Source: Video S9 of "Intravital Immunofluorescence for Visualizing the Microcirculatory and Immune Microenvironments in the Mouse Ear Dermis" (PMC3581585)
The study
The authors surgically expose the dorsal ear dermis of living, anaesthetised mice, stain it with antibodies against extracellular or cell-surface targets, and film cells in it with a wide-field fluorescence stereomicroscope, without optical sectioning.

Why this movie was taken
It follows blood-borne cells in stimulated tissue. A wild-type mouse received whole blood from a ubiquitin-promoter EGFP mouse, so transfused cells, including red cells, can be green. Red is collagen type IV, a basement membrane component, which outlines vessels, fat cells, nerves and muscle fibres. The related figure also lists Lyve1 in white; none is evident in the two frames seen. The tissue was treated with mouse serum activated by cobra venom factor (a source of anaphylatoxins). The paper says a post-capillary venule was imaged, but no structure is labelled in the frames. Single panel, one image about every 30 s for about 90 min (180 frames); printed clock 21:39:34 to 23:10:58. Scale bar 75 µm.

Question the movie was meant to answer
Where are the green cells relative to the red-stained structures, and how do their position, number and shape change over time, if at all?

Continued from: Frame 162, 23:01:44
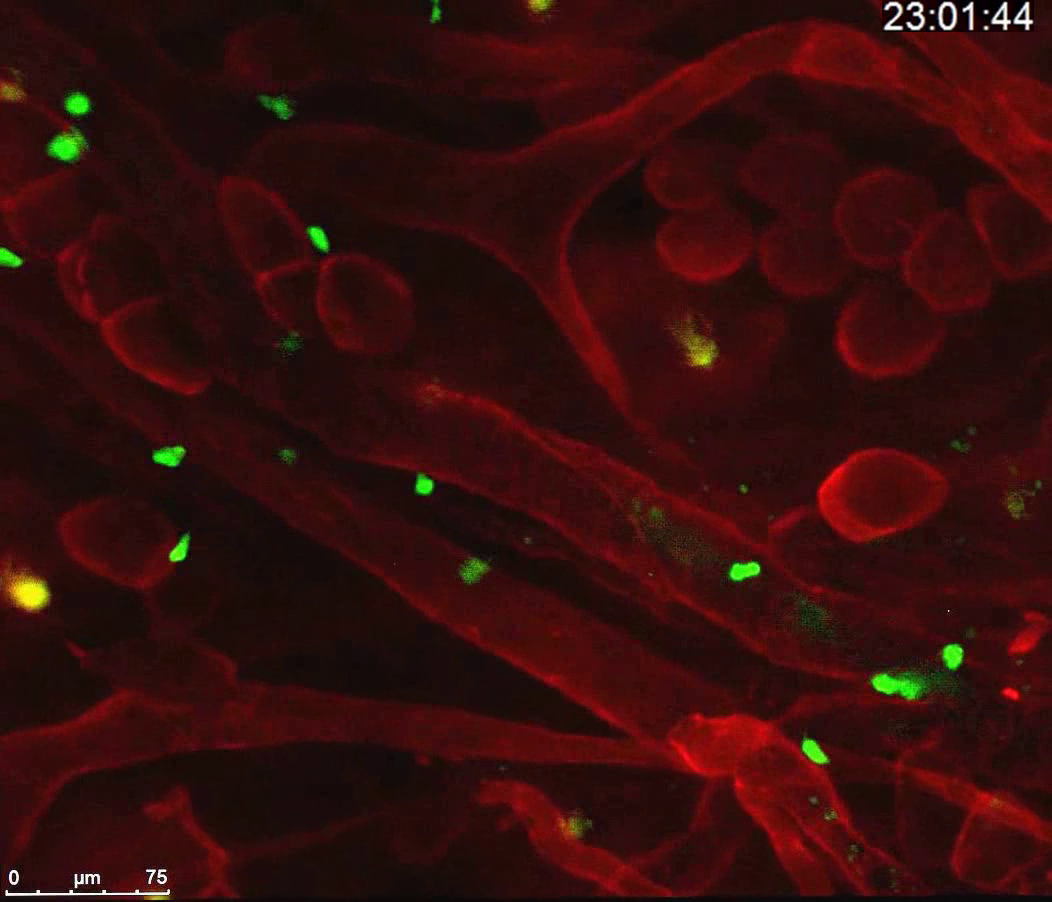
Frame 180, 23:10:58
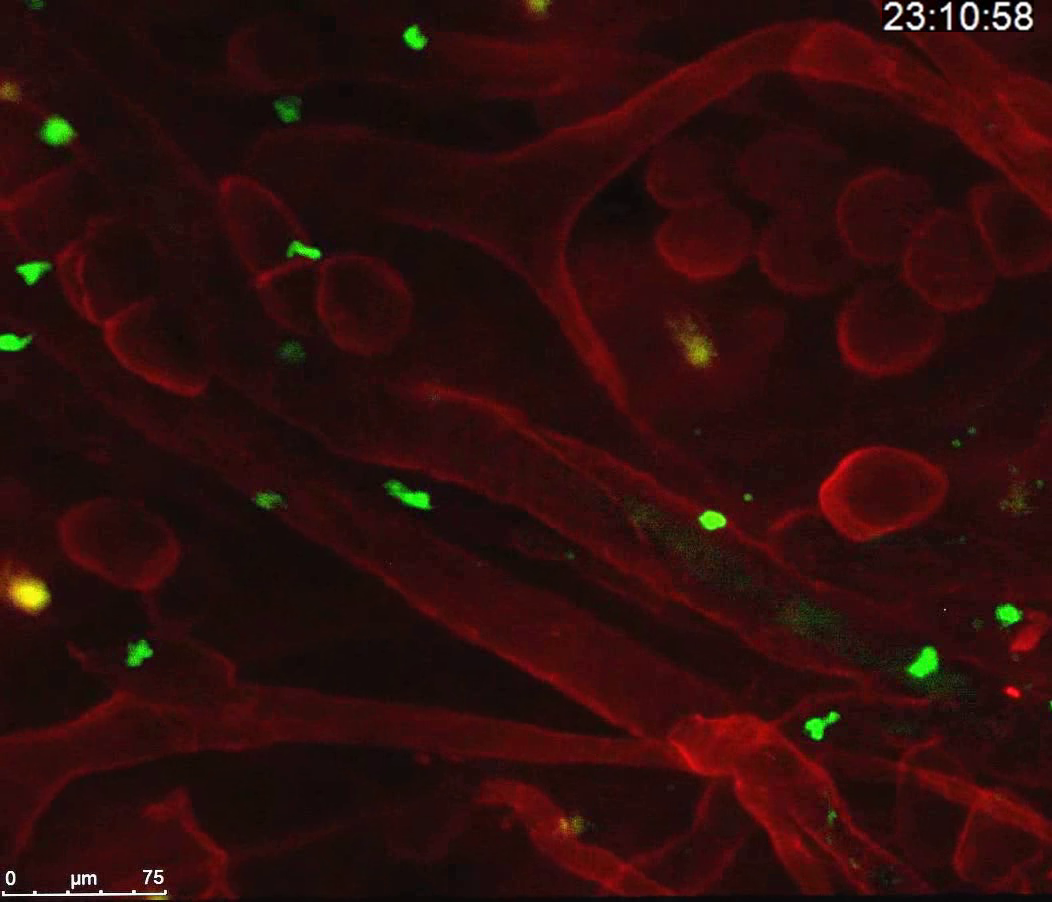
One leukocyte now shows braking, arrest and release in sequence, while those already outside keep searching the tissue. A round EGFP cell enters view within the wide vessel at 23:05 and travels toward the junction at about 45 µm/min for a minute, far slower than blood and so probably rolling. At 23:06, between the adipocytes, it slows to about 3 µm/min, stays round and sharp for three minutes, then is gone within 30 seconds of 23:09:26. It probably detached into the blood before polarising; a sudden loss of focus is less likely, since it had not been fading. Nearer the junction, the cell that had elongated at 23:01 becomes compact again, crawls about 27 µm to the vessel's far edge, and slows almost to a halt there from about 23:07, perhaps held at endothelium or basement membrane. Its exit is not shown.

The fastest clear crawler outside travels at about 10 µm/min away from the junction, while another leaves its adipocyte at about 6 µm/min. The blurred cell over the neighbouring tube turns back into the gap and meets the cell at the vessel edge by 23:08, another reversal rather than steady departure. The cell in the adipocyte cleft only reshapes, so matrix geometry may limit movement. Of the cells bunched near the junction, one leaves.

Over 90 minutes, recruitment and dispersal are well supported, but transmigration was never resolved and no common gradient emerged.

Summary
A dermal venule, probably the post-capillary venule described in the paper, captures EGFP leukocytes from blood, and crawling leukocytes then spread through the surrounding matrix. At 21:39 about seven compact EGFP cells were present, mostly beside vessels, while a lumen haze suggested flow in the wide vessel. By 21:51 cells were crawling at about 7 µm/min and changing shape, as actin-driven migration predicts. Throughout, round cells appeared whole within single 30-second intervals inside the wide vessel's outline, and several polarised within minutes, which fits arrest from blood. Some crept or rolled along the lumen first, the traceable ones toward the junction, so blood probably flows that way. From 22:29 to 22:46 three cells reached one short stretch of the lower edge or the gap outside it; between 22:42 and 22:50 another passed from newly seen to polarised to outside. Arrest was reversible: cells vanished abruptly at 21:51 and 23:09. By 23:11 about 15 cells lay scattered through the field. Neutrophils are the likeliest identity. C5a, which activates human neutrophils in vitro where C3a had no major effect [PMC9600402], is a plausible trigger; neither was tested here. In the paper's companion recording without serum, only about three or four EGFP bodies are visible at a time for four hours, whereas in another stimulated one they rise from about five to 45 in two hours. Surgery alone is therefore an unlikely cause, although these are different preparations.

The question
The movie answers this partly. Number and shape are clear: compact EGFP cells roughly doubled, from six or seven at 21:39 and 22:03 to ten at 22:26, thirteen or fourteen at 22:50 and about fifteen at 23:10. They alternate between round, stretched and forked forms. Position is clear only in projection: cells cluster over the wide vessel at 22:26, line the gap outside it by 22:50, and lie among adipocytes and neighbouring tubes by 23:10. Without optical sectioning, inside, above and below the wall cannot be separated, so emigration is supported but no wall crossing is shown. Free-flowing red cells remain an unresolved haze. It falls to about a quarter near the junction and almost to nothing between the adipocytes, but static autofluorescent bodies dim too, so this does not show that flow stopped.

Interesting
First, arrest and apparent exit concentrate where the wide vessel passes between adipocytes and just beyond. In other venules neutrophils prefer sites poor in collagen IV and laminin [PMC3448630]. Here the lower outline is somewhat dimmer beside the adipocytes, but where three cells gathered it is about as bright as farther along, so a thin wall is not evident at this resolution. I am moderately sure of the clustering; confocal stacks with laminin and pericyte staining would test the wall.

Second, the cell near the junction left and returned to the wide vessel's edge repeatedly through the movie. Its path totals about 580 µm at 6 µm/min, yet it ends only about 27 µm from its start. It could be patrolling perivascular space, perhaps as a monocyte or macrophage-like cell, or searching randomly. The returns are fairly certain, the identity is not. Ly6G and CX3CR1 labelling with 3D tracking would help.

Third, a cell entered the cleft between two fat cells by 22:59, withdrew, and lay there again at 23:10, mostly reshaping. Adipocyte basement membranes may guide or trap leukocytes. This rests on one cell; comparing many tracks beside and away from adipocytes, with integrin blockade, would test it.

